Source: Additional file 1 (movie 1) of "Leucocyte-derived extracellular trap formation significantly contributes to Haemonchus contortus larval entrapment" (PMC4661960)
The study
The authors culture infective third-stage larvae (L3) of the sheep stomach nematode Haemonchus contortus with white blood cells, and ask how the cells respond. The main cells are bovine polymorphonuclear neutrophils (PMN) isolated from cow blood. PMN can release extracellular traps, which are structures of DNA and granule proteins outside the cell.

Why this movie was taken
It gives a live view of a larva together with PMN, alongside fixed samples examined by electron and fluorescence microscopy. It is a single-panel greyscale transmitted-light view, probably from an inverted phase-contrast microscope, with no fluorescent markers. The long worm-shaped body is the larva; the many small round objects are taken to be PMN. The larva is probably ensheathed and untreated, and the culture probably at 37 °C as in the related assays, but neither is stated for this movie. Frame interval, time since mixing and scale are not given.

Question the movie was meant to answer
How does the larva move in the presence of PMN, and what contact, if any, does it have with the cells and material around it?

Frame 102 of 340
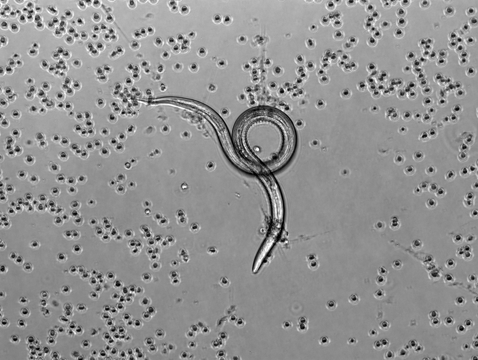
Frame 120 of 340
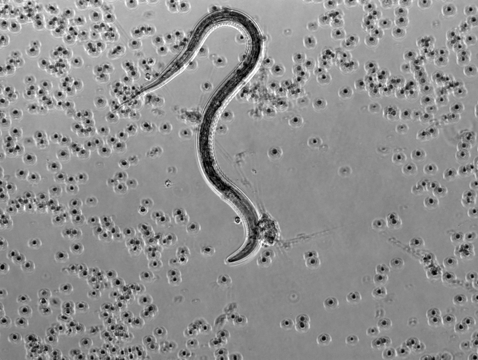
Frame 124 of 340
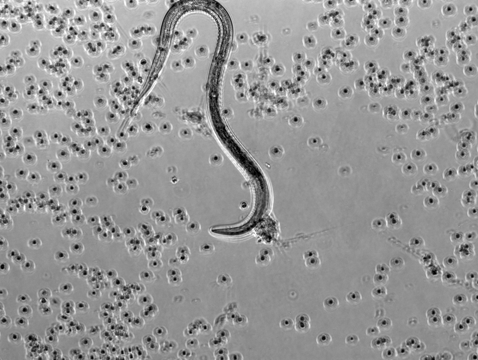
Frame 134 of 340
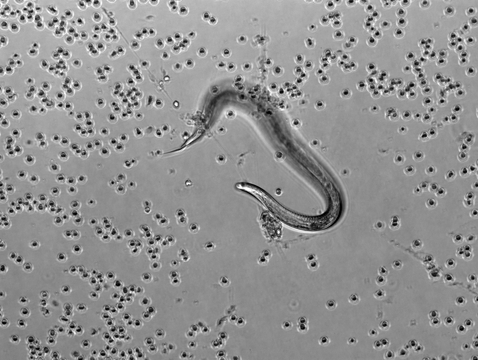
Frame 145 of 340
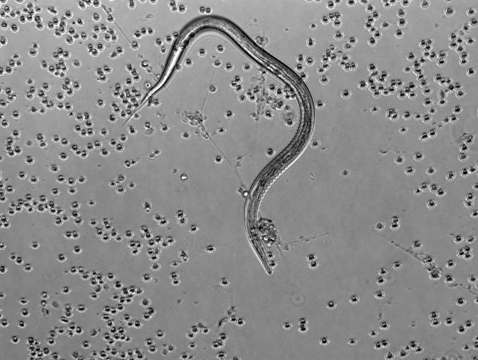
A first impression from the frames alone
The clump restrains the larva during both forward and backward strokes, and the network returns almost to its starting shape. Seen: the clump stays within roughly one to two body widths while bends run head to tail (about 88-180) and then tail to head (about 182-340). It is drawn into a peak at 223 and slackens by 232. The layout of patch, beaded strand and clump, with a second thread from the PMN group, looks much the same at 20 and 320. Inference: one flexible strand resists pull mainly in one direction, so holding against both strokes suggests opposing strands or direct adhesion to the dish. The near-return suggests elastic recoil with little creep or breakage. Trap DNA could behave this way, but its identity is unproven.

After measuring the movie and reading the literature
Neutrophil clump moors worm larva, but slowly shifts
A clump of neutrophil material, joined to threads on several sides, stays within about one worm's width of its usual place just behind a wriggling larva's head whichever way its body waves travel, but the clump and its threads do not settle back to their starting layout.

A parasitic worm larva thrashes among cow neutrophils and does not get away, because a granular clump stays stuck a short way behind its head. The tests that would show why could not be run: this movie has no DNA stain, no DNase and no free larva for comparison. Cause and material are therefore inferred.

The first reader proposed that the clump holds the larva in both stroke directions, that opposing strands or adhesion explain this, and that the network springs back almost unchanged. The first part stands for one larva, the second is reasonable, the third fails.

The movie has no cuts or repeated frames, and shift of at most 3.4 px was corrected. In 51 of 51 hand-marked frames the clump lay within 17 px, about one body width, of its median, while the head tip covered 123 by 124 px. By eye, bends ran tailward at about 94-164 and headward at about 196-328. The curvature kymograph supports this only in part and has gaps and a few contrary pairs. Mean clump position was the same in the two phases, with a 95% interval of about 5 px.

That equality hides a shift. Within the headward phase the clump moved 13 px right after about frame 285, 12.4 +/- 2.6 px after allowing for head position. The head-to-clump distance also differed between phases, 48 against 41 px, so some slack or slip is possible.

Threads leave the clump on several sides, a simple reason for holding both ways. Adhesion to the dish may help. The paper's second movie repeats the mooring, making 2 of 2 larvae, both chosen by the authors; wave direction was not measured there.

The thread layout did not return. The upper-left thread's apex ended about 17 px from its start and its last segment shortened (rho -0.81 over 14 frames), with cell-sized bodies settled on it. The peak at 223 and slackening by 230-233 are visible, but that is one event, out of focus, and the larva itself could restore the clump. Elastic recoil is not shown.

The paper already reports larvae slowed by an 'anchor-like effect' of fine trap threads joined to clumps, citing both movies and marking it in Fig. 5B. PMC5282800 uses the same term for lungworm larvae. What is left is a modest mechanical detail: in one larva, a hold that spans both wave phases but yields and rearranges.

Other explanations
1. Direct adhesion of the clump to the dish, threads incidental. For: small range. Against: clump moves up to 17 px, is drawn into a peak at 223, and shifts 12 px late. Can act with the threads. 25% as main restraint.
2. The larva's own strokes, not recoil, put the clump back. For: tip-clump r 0.43-0.62; the larva is always in contact; the clump did not fully return. Against: nothing decisive. 40%.
3. Larva not restrained, beating in place. For: no free-larva control. Against: a site behind the head stays at the clump in all 51 frames, and in movie 2. 10%.
4. Focus or stage artefact. Registered shift at most 3.4 px, static debris jitter about 0.3 px. Rejected for the clump; it does limit reading of the 223 peak and of thread marks.
5. Threads are debris or mucus, not trap DNA. Untested here. 10-15%.

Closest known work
Nearest: PMC4661960 (source, opened): same movie and same anchor-like effect, described for forward motility only. Left as new: only that the hold spans both wave phases in this one larva, and that the mooring shifts and rearranges.

PMC5282800 (opened, passages): defines the anchor-like effect for gastropod haemocyte traps; lungworm larvae captured 'mainly at one end of the body' while moving vigorously. Same phenotype, other host; no wave direction or recoil in the passages read.

PMC5951940 (opened, passages): Dirofilaria larvae entrapped, not killed, by canine NETs; DNase abolishes microfilarial entrapment, the test missing here.

PMC8151090 (opened, passages): mainly aggNETs appeared rigid enough to immobilise Angiostrongylus L3; anchored NETs listed. No tether tracking in the passages read.

Seen in searches only, not opened: PMC12302446, PMC6279769, PMC8406770, PMC12592133, PMC6138659. Two searches on NET mechanics returned no measurement of trap strands pulled by a worm.

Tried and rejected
Template tracking of the movie 1 clump failed (140 of 340 matched, median error 23.6 px against hand marks) because the worm crosses the template. Two segmentations for wave direction merged worm and cells; the third, on the 210 px nearest the head, gave 270 frames but few usable pairs and some against the reading. NW patch and a cell pair were unreliable as still controls; a right-hand debris patch was usable. Movie 2 upper-clump tracking matched 78 of 286 frames, so hand marks were used too. My first reading, that the clump had no steady drift and the same mean in both phases, was checked by splitting the headward phase and had to be narrowed. Force and stiffness not attempted: scale, interval and height unknown.

